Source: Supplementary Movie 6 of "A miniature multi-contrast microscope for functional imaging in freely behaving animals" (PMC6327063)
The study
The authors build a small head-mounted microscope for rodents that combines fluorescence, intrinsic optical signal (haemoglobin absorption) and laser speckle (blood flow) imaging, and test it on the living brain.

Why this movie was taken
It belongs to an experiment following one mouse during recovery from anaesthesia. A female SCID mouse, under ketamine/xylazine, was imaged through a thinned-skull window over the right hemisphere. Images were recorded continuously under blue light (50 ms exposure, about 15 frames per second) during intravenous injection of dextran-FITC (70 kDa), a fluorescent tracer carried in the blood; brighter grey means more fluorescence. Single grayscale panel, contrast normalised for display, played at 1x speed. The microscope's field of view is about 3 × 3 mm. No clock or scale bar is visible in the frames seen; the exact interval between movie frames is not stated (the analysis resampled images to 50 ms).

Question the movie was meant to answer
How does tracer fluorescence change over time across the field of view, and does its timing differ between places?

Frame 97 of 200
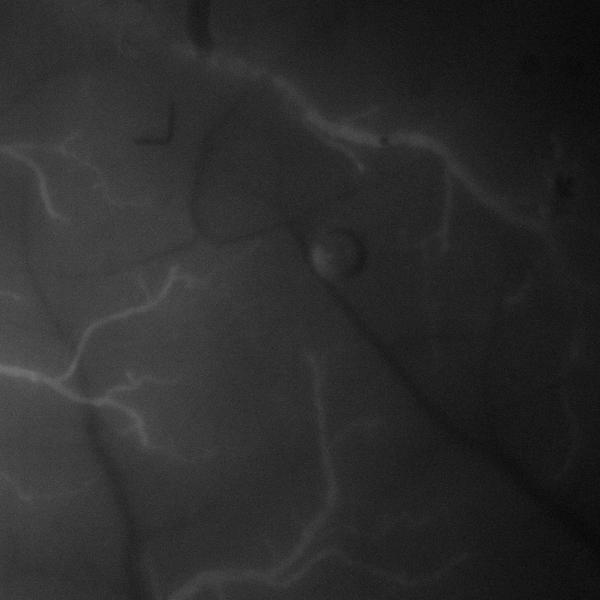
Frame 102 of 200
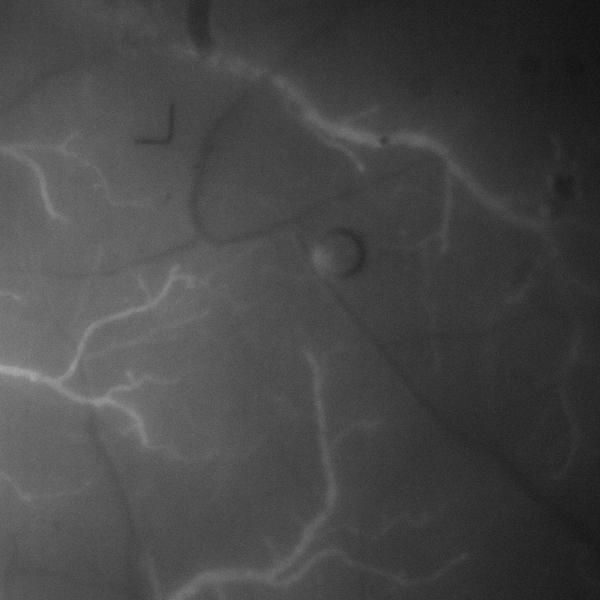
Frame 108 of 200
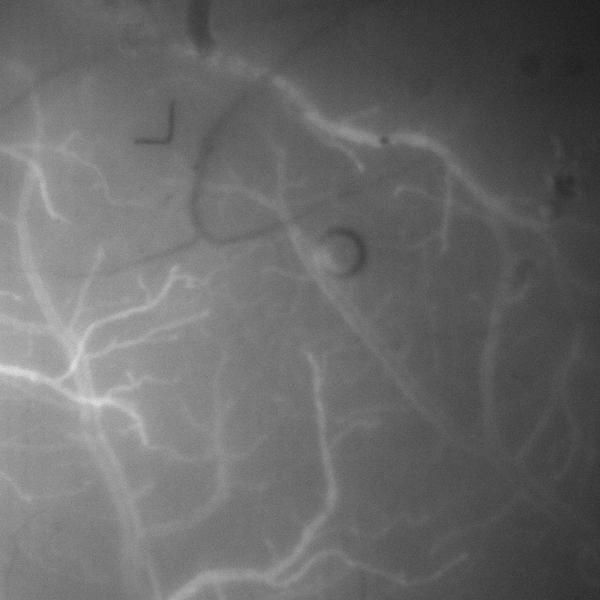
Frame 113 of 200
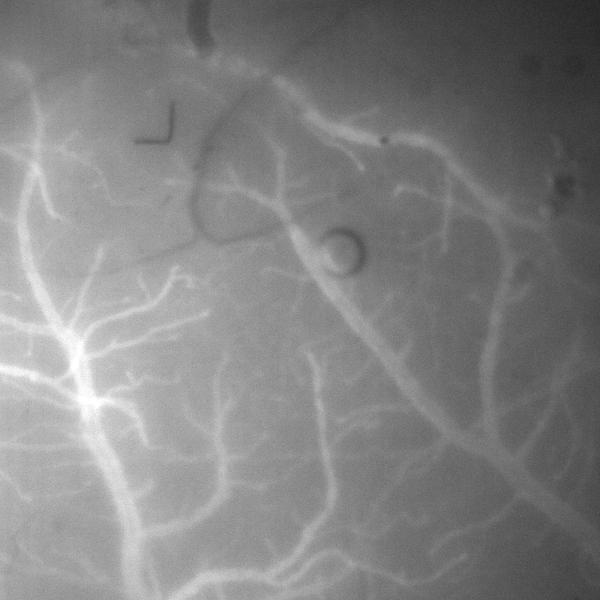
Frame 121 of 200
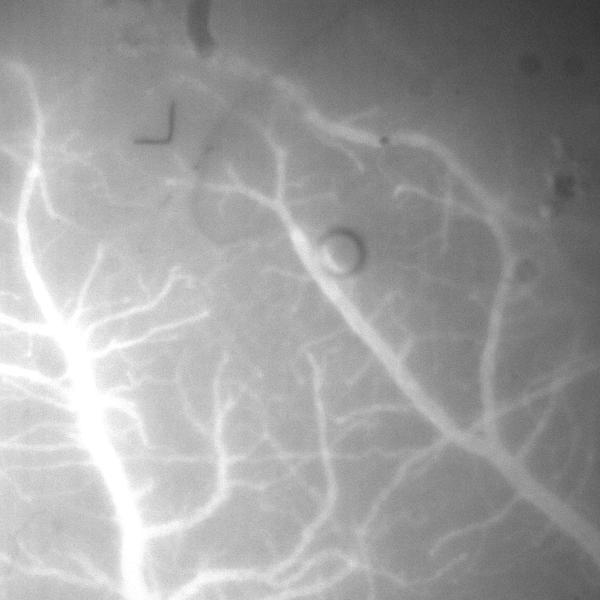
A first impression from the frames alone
A second vascular layer fills late, reverses from shadow to glow, and clears last. Seen: these vessels are dark lines at frames 97-114, nearly vanish around 121-126, are bright from about 131, and dominate at 188-200 when pial veins have faded. They cross the diagonal vein's tributaries without following their pattern. Known: the dura has its own vessels above the cortex, supplied separately from pial arteries. Inference: a superficial, probably dural venous bed. While unlabelled it absorbs excitation and emission from the cortex below, then it lights up with its own slower bolus. If so, wide-field signals beneath such vessels mix two circulations with different timing.

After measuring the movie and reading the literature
Late-filling vessels over mouse cortex, possibly dural
In one dye injection in one mouse, a branching set of vessels near the cortical surface fills about one second after the main cortical veins and holds dye longest; it probably lies above them, but which layer it belongs to was not measured.

The filling order is real, but the layer is not established. No depth imaging or second cortical bolus exists, and timing alone failed to separate the candidates: a delayed, smeared pial-vein curve fits the curved vessel almost perfectly, and so does an arterial one.

Seen. After dye enters, arteries light first, pial veins next, and a joined set of vessels last. In 6 of 6 traced late segments, contrast against tissue passes from dark to bright at frames 118-127, against 100-103 in 5 of 5 pial vein segments. Background-corrected half-rise is 120-130 against 108-111; 43-66% of peak remains at frame 199 against 23-28%. Drift, repeats and saturation do not explain this. Darkness itself is ordinary: all larger veins are dark before dye. Lateness is graded: three other small vessels fill in between.

Do these vessels lie on top? Four crossings were examined. At one, the artery under the still-dark curved vessel keeps about half its local brightness, less than at any of 92 other positions. At a second, light along the diagonal vein drops about 9% (none of 291 positions as low), though its local-excess loss is matched at 9% of positions. At a third there is no clear loss, and the fourth is too faint to test. A single control, pial artery over dark pial vein, shows little loss, but it is only one. Two of three intermediate vessels also cut what they cross. Occlusion is therefore evidence that parts of this tree are superficial, not a signature of a separate layer.

Commitment: superficial to the pial vessels about 75%; dural veins about 55%; slow pial or bridging veins about 25%; skull vessels 15-20%. Its course over the vein head, faintness in the flow map and the thinned skull fit a dural tree. Venous identity and upward drainage are inferred from a small arrival trend.

The source paper already plots the late arrival: Fig. 5d shows these vessels orange to dark red, without comment on them in the passages read. The nearest opened paper, PMC13249855, measured that superficial skull vessels fill after brain vessels; PMC11931294 already separates meningeal from cortical veins in wide-field images. What remains is one possible dural instance and a caution: an arrival-time map's latest 'veins' may not all be cortical. Depth imaging through the same window would settle it.

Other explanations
1) Slow pial or bridging veins, delayed and dispersed, some lying over arteries: about 25%. For: kinetic fit (1-R2 0.002, delay 10, tau 14 frames; artery input 0.003-0.004, so not unique), graded lateness, occlusion by intermediate vessels. Against: tree crosses the diagonal vein and appears to shade it. 2) Calvarial vessels under thinned bone: about 15-20%. For: skull thinned; skull vessels fill later in PMC13249855. Against (weak): that lag was 4.22 s to peak, here about 1-2 s under other conditions. 3) Display scaling, drift or saturation: under 2%; neighbouring vessels behave oppositely in the same frames. 4) Dark only by comparison with brightening tissue: unlikely; contrast stays about -0.07 while tissue brightens several-fold, as fixed fractional absorption gives, but every unlabelled vein does this at first, so it does not mark a layer.

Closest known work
Nearest: PMC13249855 (opened): depth-resolved dye perfusion in mice; skull vessels superficial (94 um) and later (4.22 s to peak) in 18 pairs, 3 mice. Same: superficial vessels fill after brain. Differs: skull, measured depth. Left as new: at most an instance in an ordinary wide-field movie, possibly dural, without depth. PMC11931294 (opened): meningeal veins separated from pial and draining veins in one wide-field view through a thinned window; no dye timing. PMC4181491 (opened): dural vessels mostly constrict while pial dilate. PMC9189679 (opened, passages): calvarial versus cortical vessels. PMC4245213 (search result only).

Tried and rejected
Raw half-rise did not separate late vessels from pial veins (107-108 v 106-109) because scattered tissue light dominates. Dispersion fits from vein and artery both worked, so kinetics cannot name the layer. A clean two-population arrival histogram was not found. Straight-line control profile missed the curving artery. Crossing test as a general depth rule: rejected after the placebo survey; 2 of 4 late crossings clear, 1 not, 1 untestable; of 3 intermediate-vessel crossings 2 also occlude (lateDiag x artery kept 0.69-0.71, 0 of 125 placebo; small x right vein 0.66-0.76, 0-8% of 113) and 1 does not (horizontal, 1.10). Placebo positions overlap and are not independent, and the crossing value is a minimum over 7 positions, which favours a dip. Second drift landmark unusable.

